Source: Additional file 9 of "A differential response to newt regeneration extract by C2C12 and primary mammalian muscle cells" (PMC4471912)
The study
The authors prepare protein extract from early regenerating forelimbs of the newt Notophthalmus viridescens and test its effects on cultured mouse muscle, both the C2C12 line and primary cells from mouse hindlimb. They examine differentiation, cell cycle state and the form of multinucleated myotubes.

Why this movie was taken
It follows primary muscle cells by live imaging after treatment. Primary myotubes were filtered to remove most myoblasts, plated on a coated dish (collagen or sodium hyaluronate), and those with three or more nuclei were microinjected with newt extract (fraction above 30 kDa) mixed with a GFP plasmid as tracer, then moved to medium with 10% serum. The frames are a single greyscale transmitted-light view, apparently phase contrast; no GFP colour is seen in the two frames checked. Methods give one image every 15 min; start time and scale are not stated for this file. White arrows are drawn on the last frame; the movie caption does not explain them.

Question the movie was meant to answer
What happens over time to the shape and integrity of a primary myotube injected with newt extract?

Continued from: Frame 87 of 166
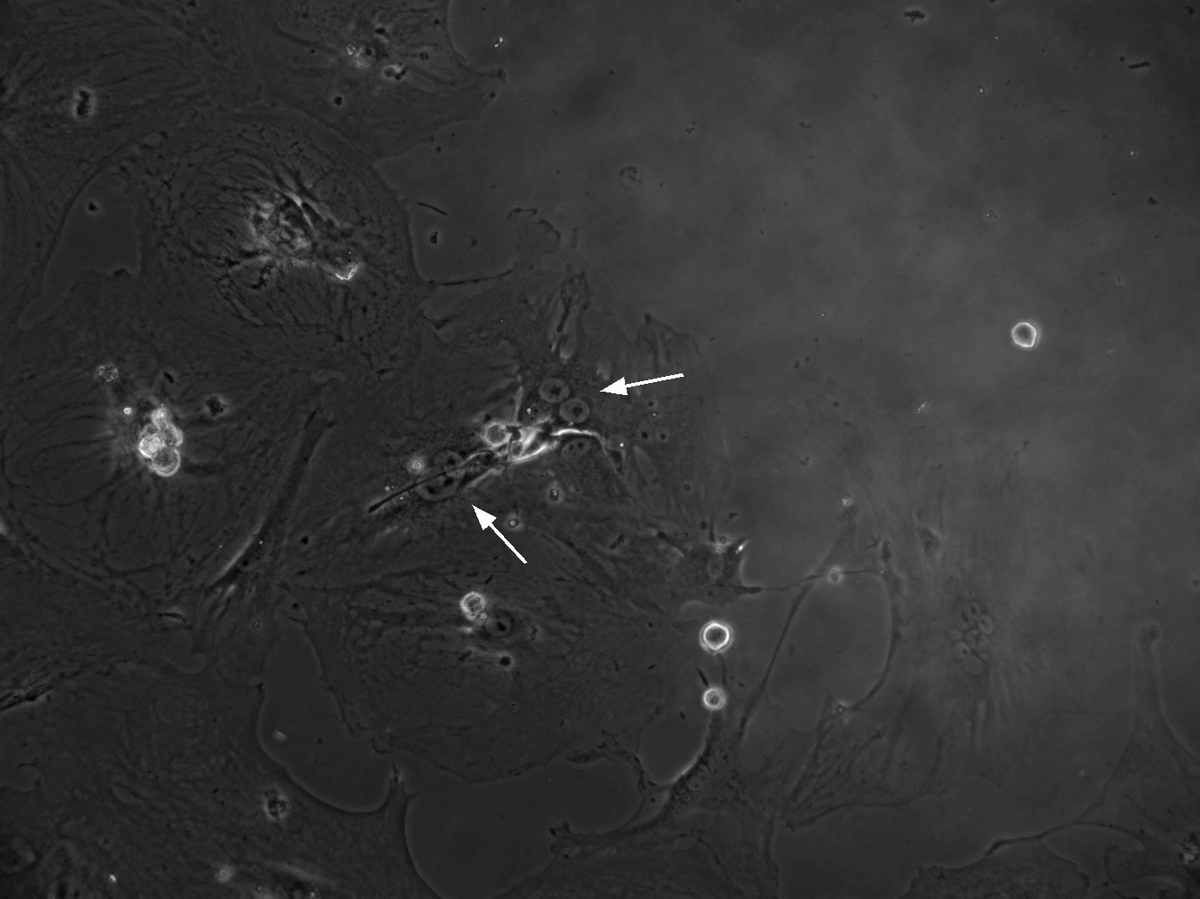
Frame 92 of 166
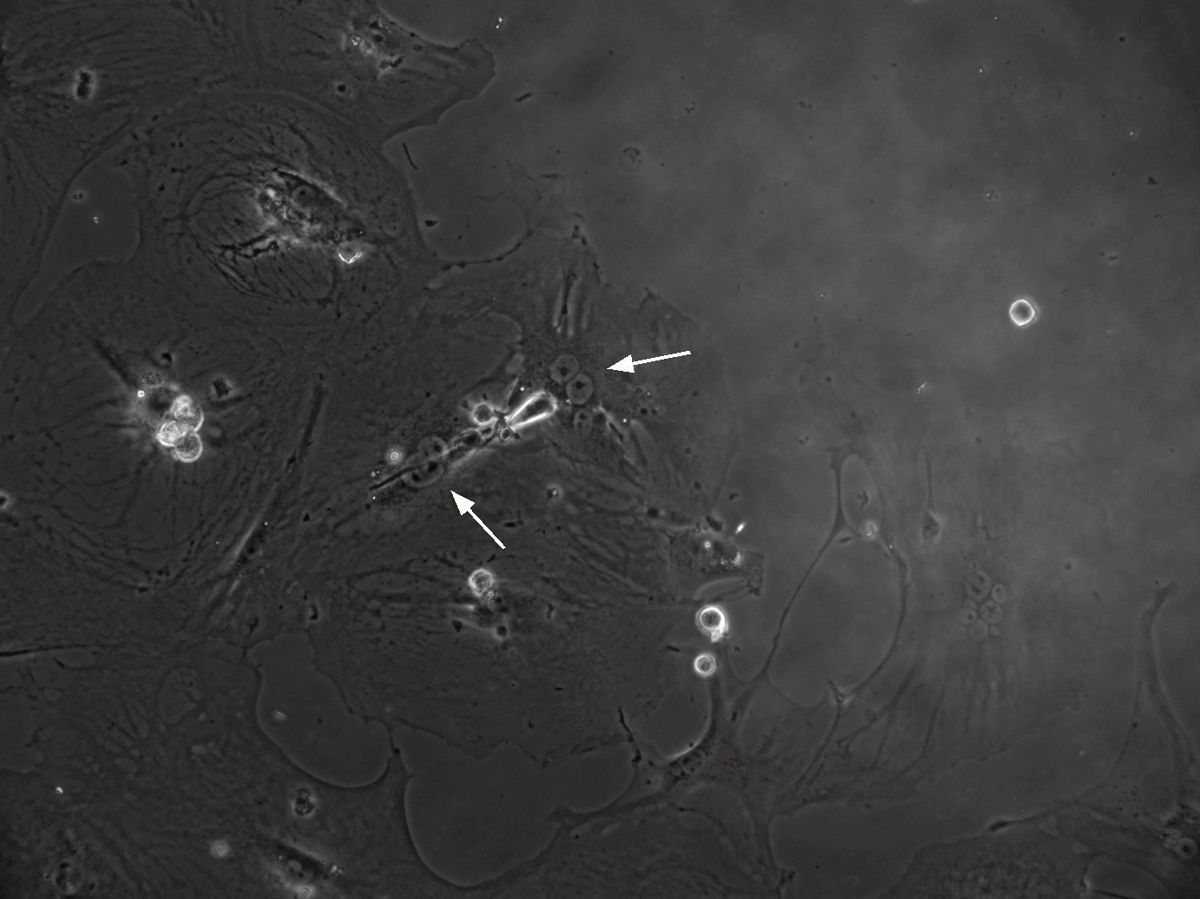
The compact cell on the arrowed myotube is giving up its reach toward the free margin and becoming more spindle-shaped. Its curved side branch withdraws by about frame 90, and its refractile body then forms a blunt wedge facing the upper nuclei, while the long arm over the lower nuclear outline holds. Loss of adhesions on the free-margin side, with actomyosin pulling that process in, would explain this. Its independent behaviour fits a separate motile cell, though it may still have come from the myotube.

The arrowed nuclear groups draw slightly farther apart, mainly because the lower one shifts along the arm. The arm crosses the lower outline and leaves a lobe on each side; the nucleoli still number about three, so this looks like one lobed nucleus or tightly apposed ones rather than nuclei dispersing. No cleft is exposed, so the strip beneath the compact cell remains undecided.

The lower-right myotube's hole extends upward between taut strands, but its five or six nuclei are now crisp and still clustered. Their faintness in my last note was therefore probably focus, not nuclear loss, and this syncytium survives retraction of its lamella.

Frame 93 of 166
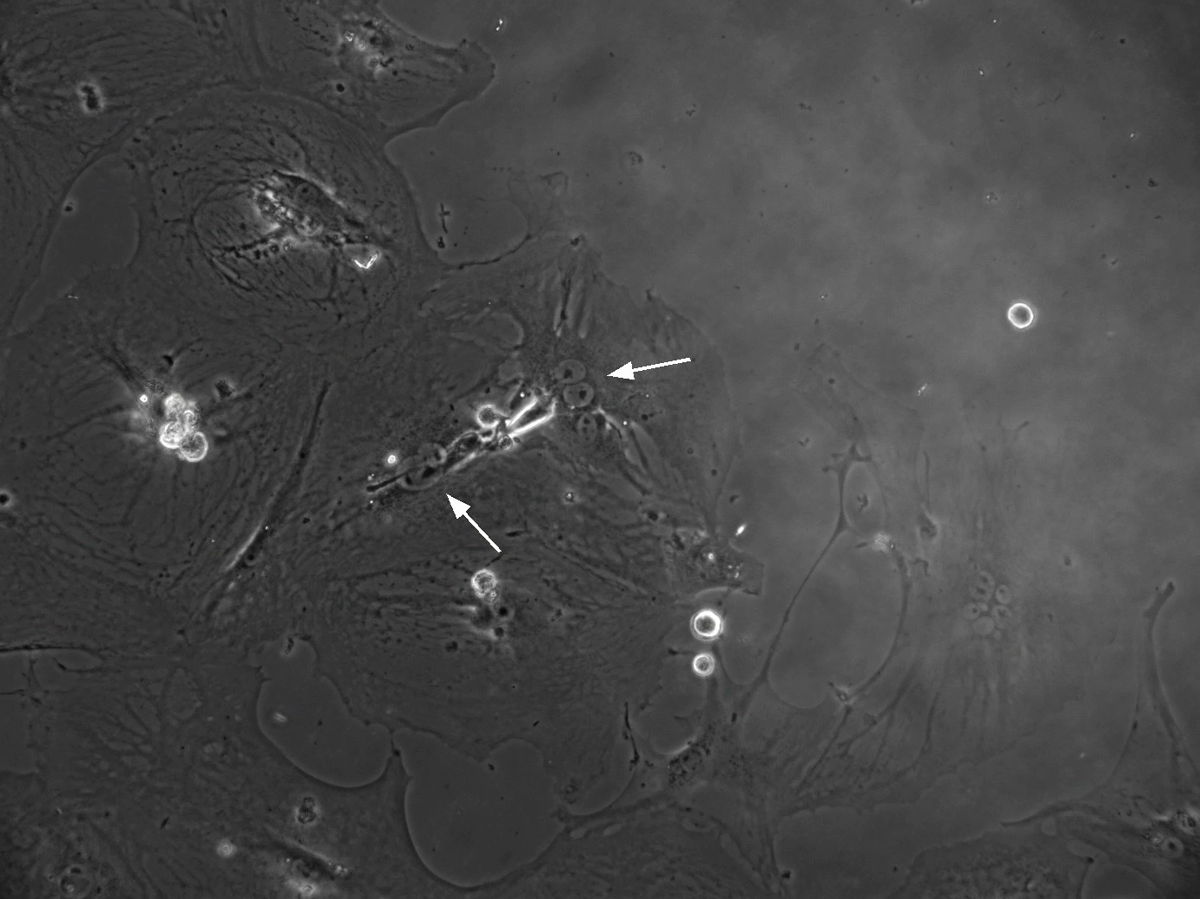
The compact cell on the arrowed myotube is changing its end nearest the upper nuclei from a closed wedge to an open, splayed tip. Within this single interval, the bright cap across the wedge breaks up, leaving two bright rims that fan into small irregular projections beside those nuclei, while the long arm at the opposite end holds. Thick, rounded margins look bright in phase contrast, so the tip is probably thinning as actin growth pushes out a small lamella; one frame cannot distinguish lasting spreading from a brief ruffle.

The myotube itself does not visibly change. Three nuclei with nucleoli lie near the upper arrow, the pair plus the smaller one beyond the bright edge, and the lobed outline with about three nucleoli lies at the lower arrow; their spacing is nearly the same, and no cleft opens. Remodelling of the overlying cell is therefore not fragmentation of the syncytium.

At the lower neighbour's free edge, a refractile sphere loses a small bulge on its underside, consistent with bleb retraction in a cell with an active cortex.

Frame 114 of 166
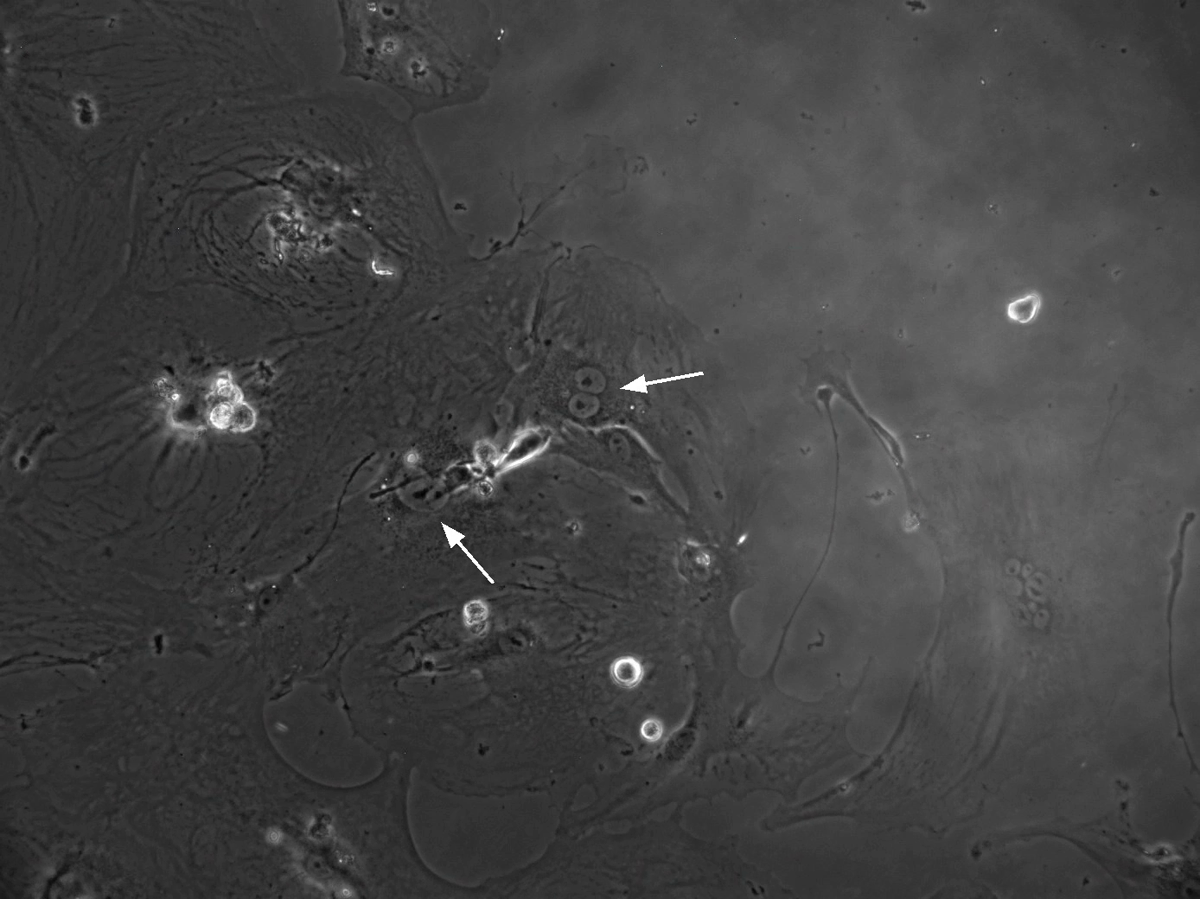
A boundary sharpens beside the arrowed myotube's upper nuclei over just over four hours at the assumed interval; the file replays four frames (97 to 100 repeat 93 to 96), so it is not five. By about frame 104 a bright, curved edge runs from the compact cell's blunt end toward the free margin, along much the same line as the one seen around frames 80 to 87. By frame 114 it separates the upper pair from the nucleus with two nucleoli, which has shifted into a tapered territory. Opposed contraction and protrusion could be dividing the syncytium there, but a mononucleated cell already lying against it fits better, since that nucleus has had an edge of its own before. No gap opens. The two arrowed groups also separate slightly, with nucleoli intact.

The compact cell's splayed tip closes again within about half an hour, by frame 95, so that opening was a brief ruffle.

Nearby, the lower neighbour spreads into the adjoining gap while two refractile spheres move inward over it, as expected of passengers on rearward-flowing actin. The lower-right myotube loses more lamella, leaving thin strands, yet its nuclei remain clustered.

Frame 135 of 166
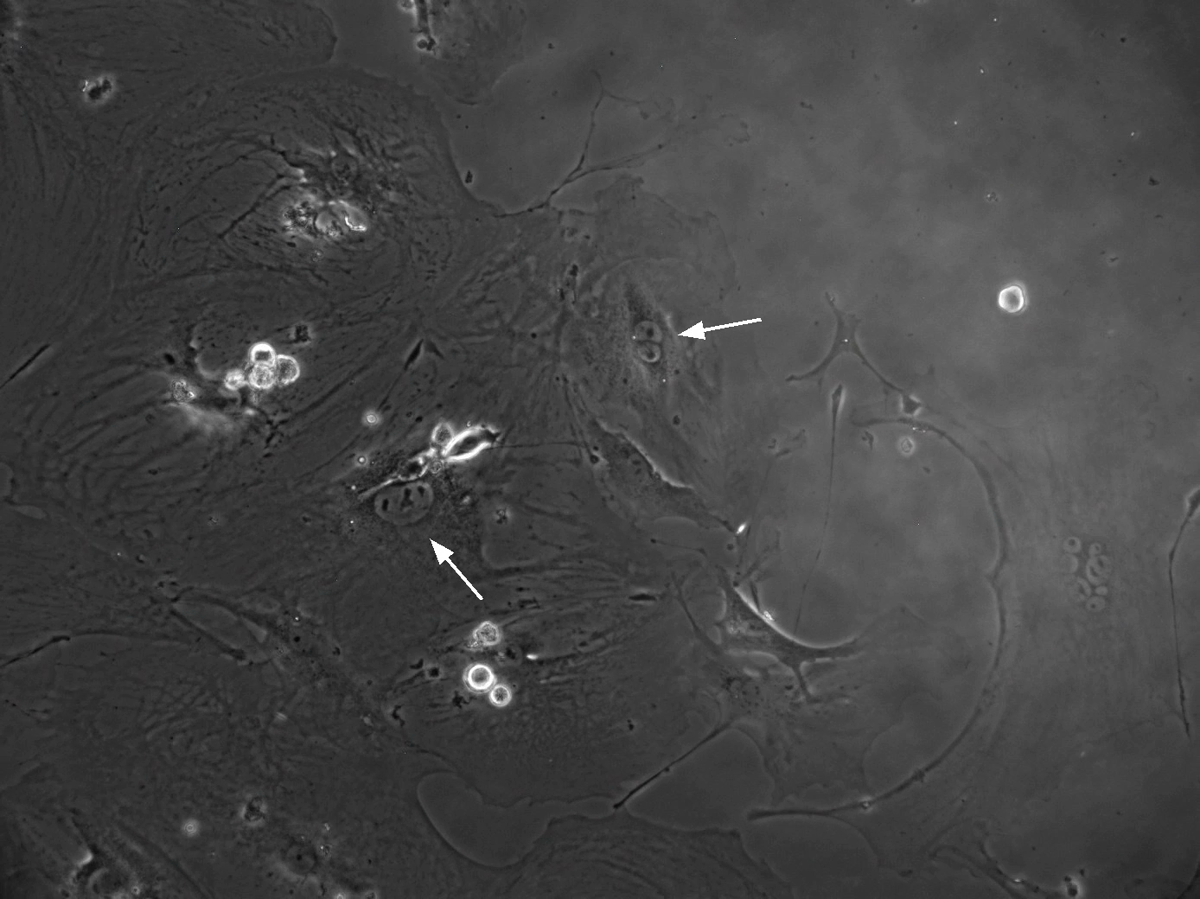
The two arrowed nuclear groups now part markedly, their spacing growing by about half over some five hours at the assumed interval, mostly because the upper pair moves toward the free margin. Around frames 121 to 125 the bright ridge joining the compact cell to the tapered territory with the third nucleus gives way to a fine thread, as if adhesion failed under opposed actomyosin pull, or as if two parts of one overlying cell were drawn apart. That territory, with its own nucleus and sharp border, now looks like a separate spindle-shaped cell.

Each arrowed group sits in its own granular cytoplasm with no mitotic figure. The upper nuclei shrink in outline by about a third as their cell body narrows, the reverse of their earlier flattening. The lower outline emerges from beneath the arm as one large, bean-shaped nucleus with about three nucleoli. This strengthens the case for separate bodies, but a thin, streaked sheet still fills the space between, perhaps a residual bridge or a neighbour's lamella. Two cells that always overlapped could also separate this way.

On the lower neighbour, the spheres steadily converge inward, again like passengers on rearward actin flow. The lower-right myotube keeps its nuclei clustered, despite the wide opening beside it.

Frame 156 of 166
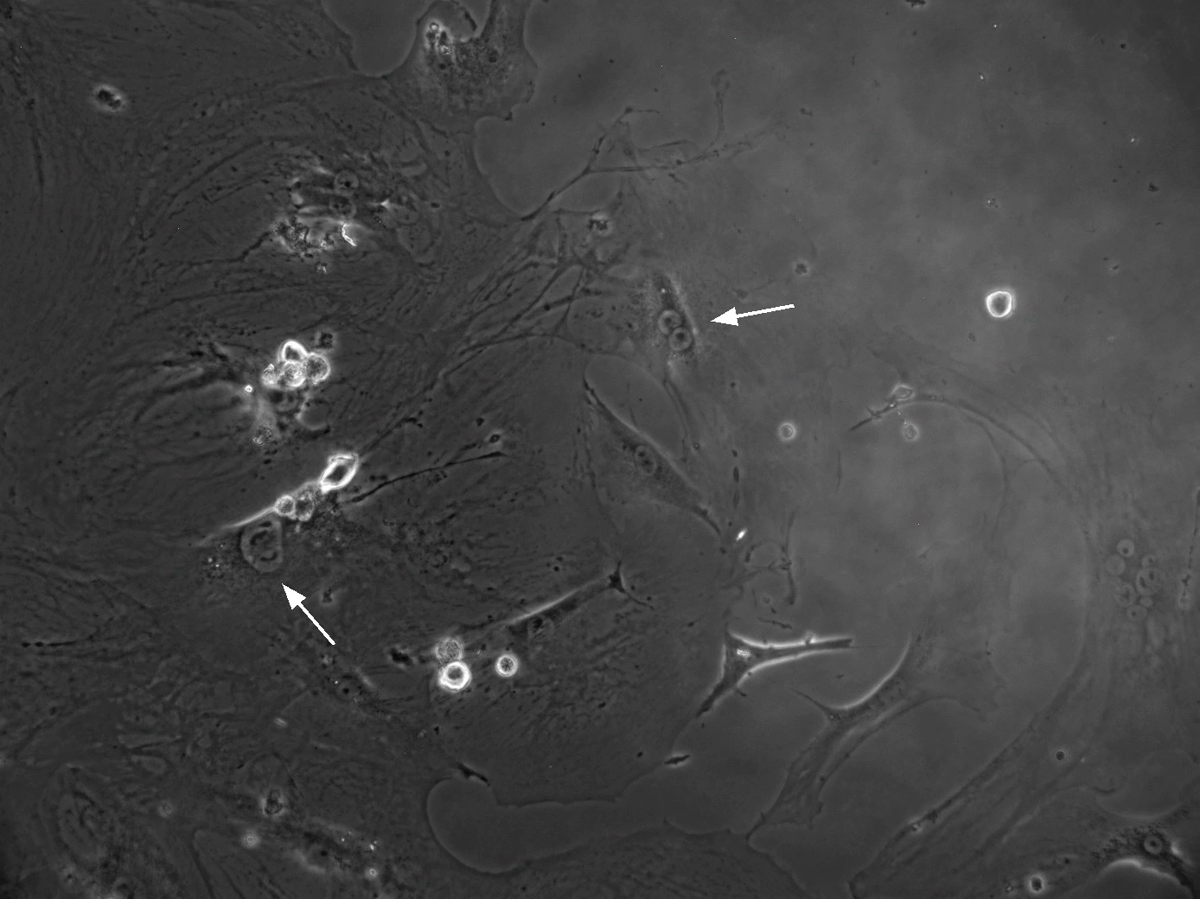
The two arrowed nuclear groups now probably belong to separate cells: their spacing grows by a further 55% or so over about five hours at the assumed interval. This time the lower nucleus does most of the travelling, carried away with the refractile compact cell. The fine thread from that cell toward the third-nucleus cell stretches, then loses its far attachment by about frame 153 and shortens, as a tether would under tension.

The upper pair occupies a narrow, tapered body, separated by a smooth concave space from the third-nucleus cell, now a distinct spindle. Intact nuclei without mitotic figures fit a syncytium pulled apart by opposed traction, but preexisting overlapping cells would part the same way. The lower nucleus narrows and bends beside the refractile bodies, partly hidden by them, yet stays within one outline, so it is probably one large nucleus deforming or turning.

Elsewhere, the lower-right myotube's lamella edge retreats further, while its nuclei stay clustered. Small cells between it and the lower neighbour contract into slender, refractile forms, so reshaping is not confined to the arrowed cells.

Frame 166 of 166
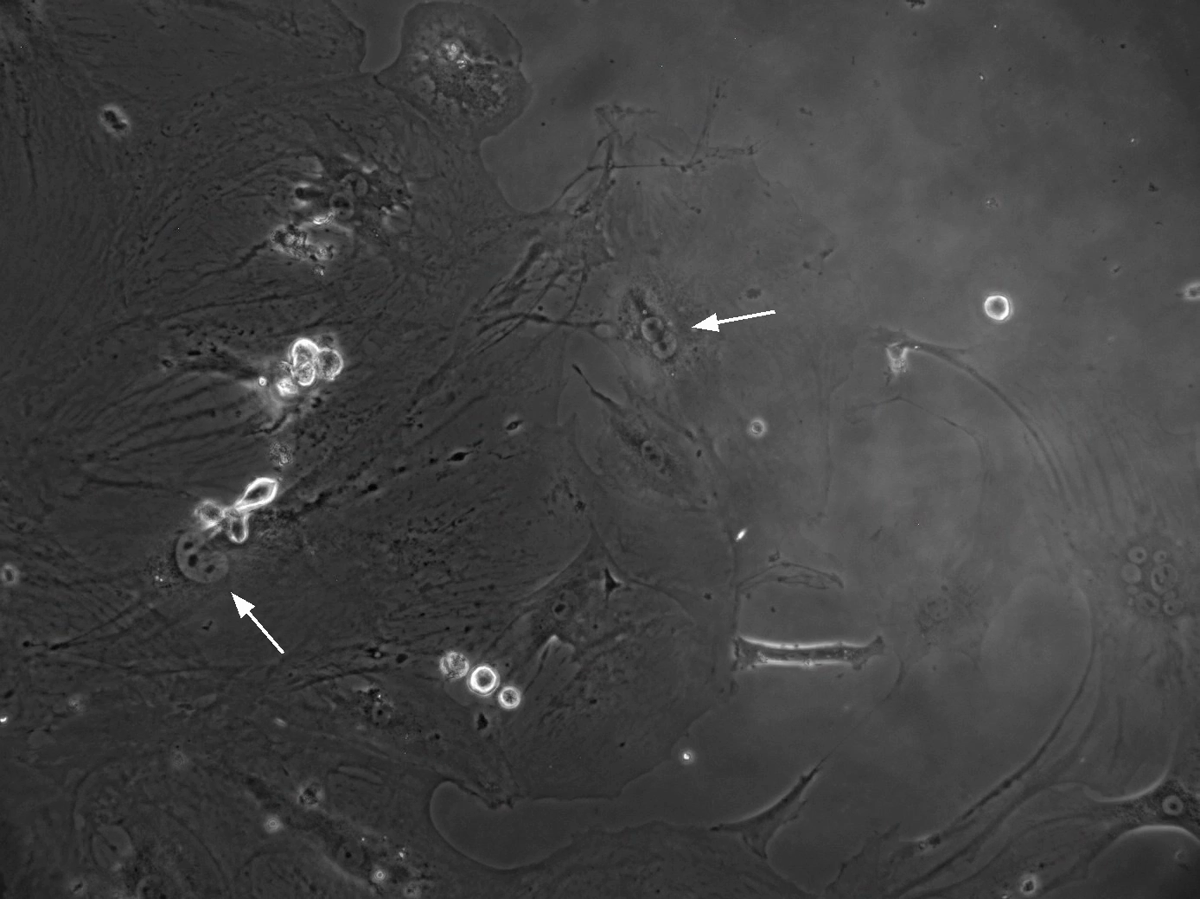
The arrowed myotube, if it was one cell, ends as well-separated pieces: a body with two small nuclei at the upper arrow and a single large nucleus at the lower one. Their spacing widens only about a further 9%, so traction is slowing, and I see no re-fusion. The lower nucleus is C-shaped with about three nucleoli, the same number its lobed outline has carried since it first came clear, so no lower nucleus needs to have been lost or shed. Its indentation faces the refractile bodies, as expected of a soft nucleus under local compression.

The upper body loses its narrow taper and spreads, as does the third-nucleus spindle, so both remain alive and adherent. The compact cell's long process instead breaks into beads, probably losing tension or cytoskeletal support.

The lower-right myotube still holds its half-dozen nuclei together. The movie therefore fits fragmentation without mitosis; salamander fibres, too, can break into viable pieces with two or three nuclei (PMC509293). But with no visible GFP or membrane label, separation of overlapping cells is not excluded.

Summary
Myotubes are syncytia whose shape reflects a balance between adhesion, actin-driven protrusion and actomyosin tension. At the assumed 15-minute interval, the compact central cell spread into a flat sheet within about 2 h (frame 9). Its outline came to show two small nuclei and one large, lobed outline with about three nucleoli (frames 18 to 26), and by about 8 h (frame 33) these lay on opposite sides of refractile bodies in still continuous cytoplasm. From about 9 to 15 h (frames 37 to 61) a dark band, then branched arms, spread from those bodies across the sheet. A third small nucleus with two nucleoli lay in the band, so these are probably processes of an overlying cell, which hid the key strip.

The groups parted slowly until about 27 h (frame 114; four replayed frames are not counted), then markedly by about 32.5 h and 38 h (frames 135 and 156). At about 40 h (frame 166) a two-nucleus body lay far from one large nucleus. The small nuclei enlarged about threefold in outline while the sheet was spread, then shrank by a third as their body narrowed. Opposed traction probably drove the separation, since I saw no mitotic figures. The unarrowed lower-right myotube lost lamella but kept its nuclei clustered.

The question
The movie answers partly. The arrowed cell, probably the injected myotube, spreads (frames 1 to 9), sorts its nuclei into two places (frame 33) and ends as widely separated nucleated territories (frames 135 to 166). The edges seen across it at frames 40 to 61 are better explained by an overlying cell than by cleavage. The followed nuclei kept their outlines and the bodies stayed adherent, which fits fragmentation without division or death. In the companion C2C12 movie, by contrast, the marked cell rounds up, loses its nuclear outlines and separates around two dark bars within a few frames, which looks like division; nothing similar happens here. Nor is this complete conversion to mononucleated cells, because the upper body keeps two nuclei.

The central cell began isolated except for a thin tether, so the pieces probably come from that first compact body. Whether it was one syncytium or a clump of adherent cells is not shown: the split is hidden beneath refractile material. Without visible GFP, a membrane label or a control-injected myotube, neither the origin of the pieces nor an effect of the extract is established.

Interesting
1. The lower arrowed nucleus is three to four times the projected area of each upper one, lobed and with about three nucleoli, from mid-movie to the end (frames 74 to 166), and it already looks larger at frame 24. It could hold extra DNA, be several nuclei pressed together, or belong to another cell type. Confidence: high for size, low for cause. Test with EdU, DNA-content measurement, a lamin stain and a myonuclear marker such as PCM1.

2. The lower-right myotube loses much of its lamella yet keeps about half a dozen nuclei together (frames 92 to 166). Nuclear clustering may depend on perinuclear microtubules rather than the cell margin. Confidence: high for clustering, low for mechanism. Test by depolymerising microtubules or disrupting nesprin, after establishing whether it was injected.

3. Refractile spheres gather toward the centres of broad cells (frames 14 to 26 and 114 to 135), suggesting transport on rearward actin flow. The compact cell's active arms (frames 58 to 92) show that some refractile material is probably living. Confidence: moderate. Test with actin speckle imaging, inert beads, a viability dye, and membrane labels for cell origin.

